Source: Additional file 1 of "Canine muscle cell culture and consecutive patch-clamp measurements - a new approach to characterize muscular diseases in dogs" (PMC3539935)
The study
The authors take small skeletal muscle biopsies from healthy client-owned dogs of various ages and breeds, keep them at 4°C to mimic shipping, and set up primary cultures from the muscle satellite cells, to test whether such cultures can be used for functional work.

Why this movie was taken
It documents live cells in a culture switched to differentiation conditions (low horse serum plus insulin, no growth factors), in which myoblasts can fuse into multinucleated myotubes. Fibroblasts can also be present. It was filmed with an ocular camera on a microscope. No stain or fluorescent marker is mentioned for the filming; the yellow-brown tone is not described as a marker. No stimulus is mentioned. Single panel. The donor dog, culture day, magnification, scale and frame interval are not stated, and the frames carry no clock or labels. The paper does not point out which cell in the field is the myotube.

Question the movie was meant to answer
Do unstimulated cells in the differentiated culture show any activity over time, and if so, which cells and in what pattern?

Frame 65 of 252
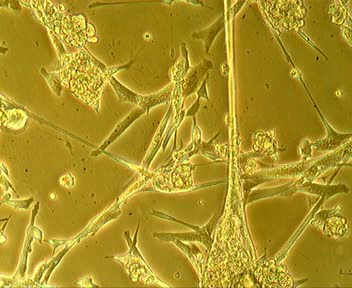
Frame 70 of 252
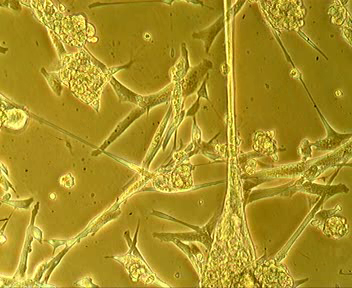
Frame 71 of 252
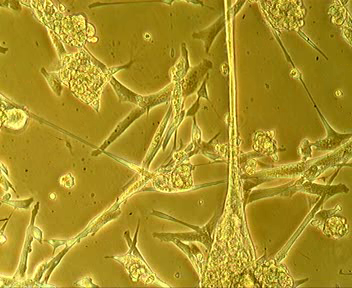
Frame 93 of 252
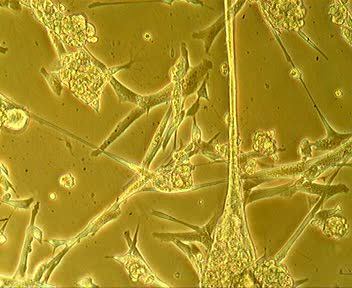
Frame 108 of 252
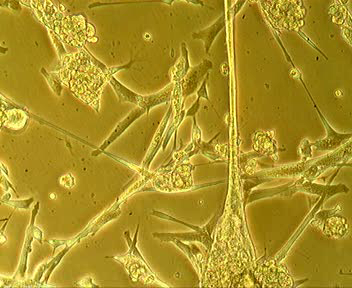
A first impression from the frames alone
Separate cells at opposite edges of the field move with all three cable twitches, one of them away from the cable. Seen: the edge clump shifts toward the cable from the start of each event. The bright rounded cell at the far edge moves outward, away from the cable, nearer each peak. Most cells between them stay still, so stage drift is unlikely. Inference: a single tug from the cable does not easily explain the outward movement, so active muscle outside the field may fire with the cable or share an anchorage with it. Established: separate nerve-free rat myotubes can fire together, probably through electrical coupling [PMC5095645]. A mechanical network reaching beyond the field remains possible.

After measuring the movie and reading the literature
Distant edge cells move with each muscle twitch
In all three twitches of one long cultured dog muscle cell, a clump at the right edge and a round cell at the left edge of the picture also shift by roughly half a pixel, the left one away from the muscle cell; what pulls them lies untested, probably outside the picture.

What cannot be answered comes first: whether the edge cells are pulled by separate active muscle needs a wider field, a calcium signal or a cut cable, and none exists here. There is one movie, one field and three twitches.

The movement itself is real. In 3 of 3 twitches of the long myotube, the clump at the right edge shifts left and down, toward the cable, and the bright round cell at the left edge shifts left and up, away from it. Against local baselines they move 0.48-0.69 and 0.38-0.57 px, while quiet stretches give at most 0.07 and 0.03 px. Of 22 tracked places, 8 move more than 0.1 px in every twitch and 14 in none. The tracker recovers an artificial shift, and colour channels agree.

The pull on the left cell seems to come from outside the picture. A thin strand joins this cell to a junction near the cable. In 3 of 3 twitches its sideways displacement is largest near the cell and fades to about 0.03 px at the junction; six quiet comparisons show no such slope. A tug from the cable through this strand predicts the reverse. The clump moves with the upper cable at the weak first step in the two twitches that have one, when the left cell is nearly still, suggesting a shared anchorage above the field (inference).

Neither edge object simply copies the middle of the cable. While the mid-cable is down to 10-33% of its peak, the left cell is still at 98-100% in all three twitches. The cable's broad base also relaxes more slowly (42-45% at frames 71-81), so part of this hold may be sustained shortening of the same myotube. Clump and left cell relax in the same recorded steps.

Several results go against a neat story. The central clump also moves slightly away from the cable, 0.06-0.09 px, as slack release would predict. Specks just below the left cell shift with it, so halo, compression or dragged coating is unresolved there. Open space below the right clump was too noisy to judge. Held frames and a missing clock rule out true latencies.

The interpretation is therefore partly supported. Something off-field moves with the cable, about 80%; I favour one mechanical network or branched myotube (55%) over separate co-firing muscle (25%). The paper reports only spontaneous myotube contraction, and its four figures plot no movement. The nearest opened paper, PMC6190753, already shows synchronised activity across nerve-free muscle cultures; PMC5095645 leaves open coupled cells or branches. What remains new is a small description.

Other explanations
1. Separate off-field myotubes firing with the cable (about 25%, inferred). For: outward movement, edge-weighted gradient, time course unlike mid-cable's (3 of 3); synchrony is known in nerve-free cultures. Against: 0 of 2 edge objects were shown to be muscle or to shorten; no electrical or calcium signal; the common relaxation steps need no second source.
2. Tug or slack release through the visible strand from the cable (about 12%). For: the strand reaches a junction near the cable, and the junction-side clump moves slightly left, as release would predict (0.06-0.09 px). Against: the left cell moves 4-8 times farther than that clump and the gradient runs the wrong way in 3 of 3.
3. Compression or local image distortion (about 5%). For: sub-pixel motion in blocky MPEG; two specks and a strip just below the left cell shift with it (-0.13 to -0.55 px dy). Against: the strip's quiet values reach 0.16 px and it is gone one strip lower; 14 of 22 boxes stay still; displacement survives refresh frames; channels agree.
4. Fluid flow (about 3%). Against: the loose round cell at (68,181) moves 0.01-0.04 px, its quiet level.

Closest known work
Nearest: PMC6190753 (opened, passages read): primary muscle cultures on a dense electrode array synchronised so that contractions were seen electrically across the chip. Same: separate places active together without nerves. Differs: electrical recording, denser and more mature network, no displacement directions.
PMC5095645 (opened, passages read): rat myotubes firing in apparent synchrony over 0.8 x 0.8 mm. The authors did not discriminate between coupled myotubes and branches of one cell, so it supports 'separate' myotubes less than the first reader wrote.
PMC7411013 (opened, searched): traced points displaced on contracting myotubes on gelatin gel; no synchrony or passive-drag passage returned.
PMC10427763 (opened, searched): velocimetry contractility assay; nothing on passive neighbours returned.
PMC3539935: the source.
Left as new: only the description, in one field, of two edge objects moving in opposite directions with 3 of 3 twitches, with a slower course than the mid-cable. Its cause is open.

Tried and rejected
Stage drift: rejected, 14 of 22 boxes still in all three twitches. Wide distortion: rejected; close to the left cell unresolved, since specks and the strip beneath it move with it and the strip above and below is too noisy. Below the right clump the open-space test was inconclusive (-0.33, -0.02, -0.09 px dy against quiet up to 0.16); the strip to its left was still. Slack release through the visible strand: disfavoured, not excluded. A true lag between cable and left cell: not claimed, because exposures are held and small movements may be skipped by the codec. The large value for the strand at the extreme left edge was dropped from the argument: along-strand tracking is poorly constrained and its quiet value reached 0.3 px. The automatic speck map had only one speck within 35 px of the left cell. Searches for passive drag of neighbours gave no direct match, which is weak evidence of absence.

